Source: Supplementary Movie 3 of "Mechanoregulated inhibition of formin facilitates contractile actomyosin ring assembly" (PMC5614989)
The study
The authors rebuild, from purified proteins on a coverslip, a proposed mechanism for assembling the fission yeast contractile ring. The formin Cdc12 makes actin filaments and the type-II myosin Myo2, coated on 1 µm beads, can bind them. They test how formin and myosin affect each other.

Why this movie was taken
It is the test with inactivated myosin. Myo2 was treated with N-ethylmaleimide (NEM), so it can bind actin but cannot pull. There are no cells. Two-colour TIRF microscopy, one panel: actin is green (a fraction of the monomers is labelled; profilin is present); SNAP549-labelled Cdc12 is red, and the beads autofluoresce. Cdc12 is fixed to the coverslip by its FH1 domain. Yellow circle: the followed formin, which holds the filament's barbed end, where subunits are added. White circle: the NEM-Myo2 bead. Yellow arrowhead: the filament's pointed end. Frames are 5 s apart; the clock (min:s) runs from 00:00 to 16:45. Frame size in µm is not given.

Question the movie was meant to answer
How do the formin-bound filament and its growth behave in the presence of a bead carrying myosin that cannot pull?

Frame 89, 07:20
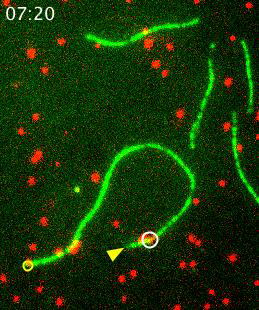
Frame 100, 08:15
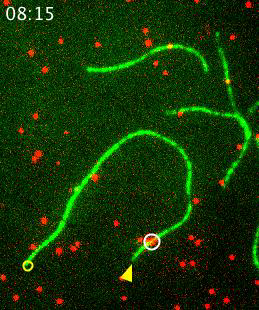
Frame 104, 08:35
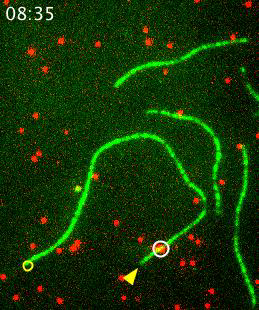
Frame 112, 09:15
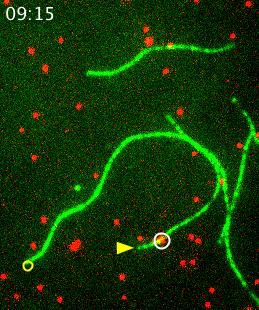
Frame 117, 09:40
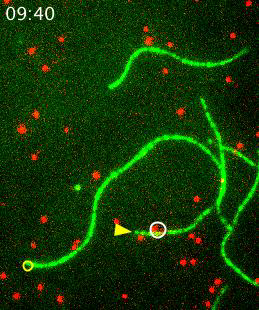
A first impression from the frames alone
Sister pieces of broken filaments seem to differ in growth: the upper piece lengthens, the others do not. Seen, by rough tracing on the sheets: the upper free filament and the middle piece were one filament at 06:40, and their lengths at 07:10 add up to about the old length. The upper piece is clearly longer by 08:05 and grows further by 11:45, while the middle piece keeps its length to about 08:05. The lower piece of the other broken filament, which later touches the arch, keeps nearly the same length from about 08:05 to 13:20, while the captured filament grows steadily. Established: a break gives the pointed-side piece a new bare barbed end, which should elongate in profilin-actin that supports Cdc12 growth. Inference: if the upper piece kept the growing barbed end, the middle piece's fresh barbed end fails to grow, perhaps because light damage blocks it or Cdc12 from solution caps it. The lower piece may instead have kept an already blocked end. The notes used free filaments only as passive neighbours, but they are an internal control for barbed-end state.

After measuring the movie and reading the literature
Broken actin filaments: fresh ends barely grow
When two free actin filaments snapped in this single purified-protein movie, the newly exposed growing-type end hardly grew in either case (2 of 2) over 2.6 and 6.6 minutes, while the one old growing end that stayed in view kept growing at its former speed; why the new ends stalled was not tested.

The tests that would identify the cause (lower light dose, fresh differently coloured actin after the break, a capper assay) cannot be run from the movie, so the mechanism is untested. What follows rests on two breaks in one movie.

A broken actin filament should yield one piece with the old barbed end and one with a new bare barbed end, and with plentiful monomer both should grow. Uneven labelling gives each filament a speckle barcode. In the upper free filament it recedes from the upper-left end, so that end is barbed and grows at about 0.29 px/s. At 07:00 the 220 px filament splits into 111 and 108.5 px. The upper piece continues at 0.291±0.005 px/s. The middle piece carries the pointed half of the barcode, so its broken end is a fresh barbed end; followed for 155 s by a terminal dot and gap, it shifts 2 px or less where about 45 px was expected.

The second filament, also growing at its upper end (0.27±0.05 px/s), breaks at 07:10. Its lower piece matches the parent barcode, so it too has a fresh barbed end; this corrects the first reader's alternative of an old blocked end. It stays 150±4 px to 13:45, and over the first minute its fresh end shifts by -0.75 px on average while the upper piece moved 20 px. Its old-end sister left view after three frames, so the full sister comparison exists once. The captured filament grows at 0.458 px/s.

Against a strict zero, fresh-end slopes are slightly positive (0.011±0.004 and 0.005±0.002 px/s), 2-4% of the old end's rate. "Stalled or nearly so" is the claim.

Light damage at the break is the likeliest cause (about 45%), but the longer captured filament, imaged throughout, shows no break, which weakens it. A contaminating capper or severing-capper is the main rival (about 27%). No persistent formin spot marks the ends, though dark formin cannot be excluded.

Fig. 2 and Supplementary Fig. 10 show only captured filaments and beads; keyword reading of text, supplement and reviews found nothing on these breaks. Nearest is PMC4443854: severed ends nearly always grew unless Cofilin, Coronin and AIP1 were all present. What is left as new is the same pattern without those proteins listed. Movies 1, 2 and 4 gave no usable break.

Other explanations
1. Contaminating sever-and-cap or capping protein, old ends protected by formin or not yet met: about 27%. For: immediate, lasting block at fresh ends only. Against: none listed; a free capper must reach both ends within frames; if old ends are bare, a free capper is nearly excluded. Whether F1, F2 and U carry detached Cdc12 is unresolved: rate 0.63 of the captured filament, similar brightness (156-168 against 163-167 near the growing end), no persistent red spot, but bleached or unlabelled formin would be invisible.
2. Cdc12 released from the glass caps fresh ends: about 8%. Against: no persistent red spot; 3 µM profilin present, in which Cdc12 elongates; formin was immobilised. Isolated red values at ends in single frames (M 95; L 99; U 98, 101, 144) coincide with surface spots.
3. NEM-Myo2 shed from beads: about 5%. No test.
4. Very slow rather than blocked growth (the small positive slopes of): about 8%.
5. First reader's idea that L kept an already blocked old end: about 3%; barcode puts L on the pointed side of a parent growing at its other end.
6. Other: about 4%.

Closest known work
PMC4443854 (opened) is nearest. Same: in profilin-actin the original barbed end keeps growing while ends made by severing do not. Differs: that block needed Coronin, Cofilin and AIP1 together; with Cofilin alone, or with one partner, nearly all severed ends grew. So it is also the published control that fresh ends normally grow. It mentions photo-induced dimers pausing depolymerisation, citing work I did not read. Left as new: stalled fresh ends after breaks with no severing or capping protein in the listed mix, 2 of 2 ends, 1 movie, cause unknown.
PMC5614989 (source, opened): same movie, not reported.
PMC4660045, PMC4660058 (search result abstracts only): capping protein blocks barbed ends and can share them with formin; bears on rival 1.
PMC1305136: requested, not available.
Seven searches found no closer case; older closed papers on photodamage may exist.

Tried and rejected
- Endpoint lengths alone: unreliable at crossings, so speckle correlation was added.
- First L slope, 0.026±0.006 px/s: the -4 to -8 px early offset came from traces not carried to the filament end; re-run, mean -0.75 px. Later outliers (frames 140, 141, 144) were endpoints sliding onto the captured filament; these frames were dropped after inspection, and the cleaned slope is 0.005±0.002.
- Matching U to F1's full profile gave ambiguous offsets in a check. With a restricted search, r is 0.48-0.68. U's identity rests on frame-to-frame tracking, conserved length, and speckles fixed to its broken end.
- Upper piece of F2: 69, 71, 74 px in 3 frames, too short to use.
- Red-channel search for formin at ends: nothing persistent.
- Absolute rate: U is about 10 subs/s only if the captured filament grows at 16.2 subs/s; an inference.
- Correction to my first version: seven searches, not eight; the strict-zero wording is narrowed.

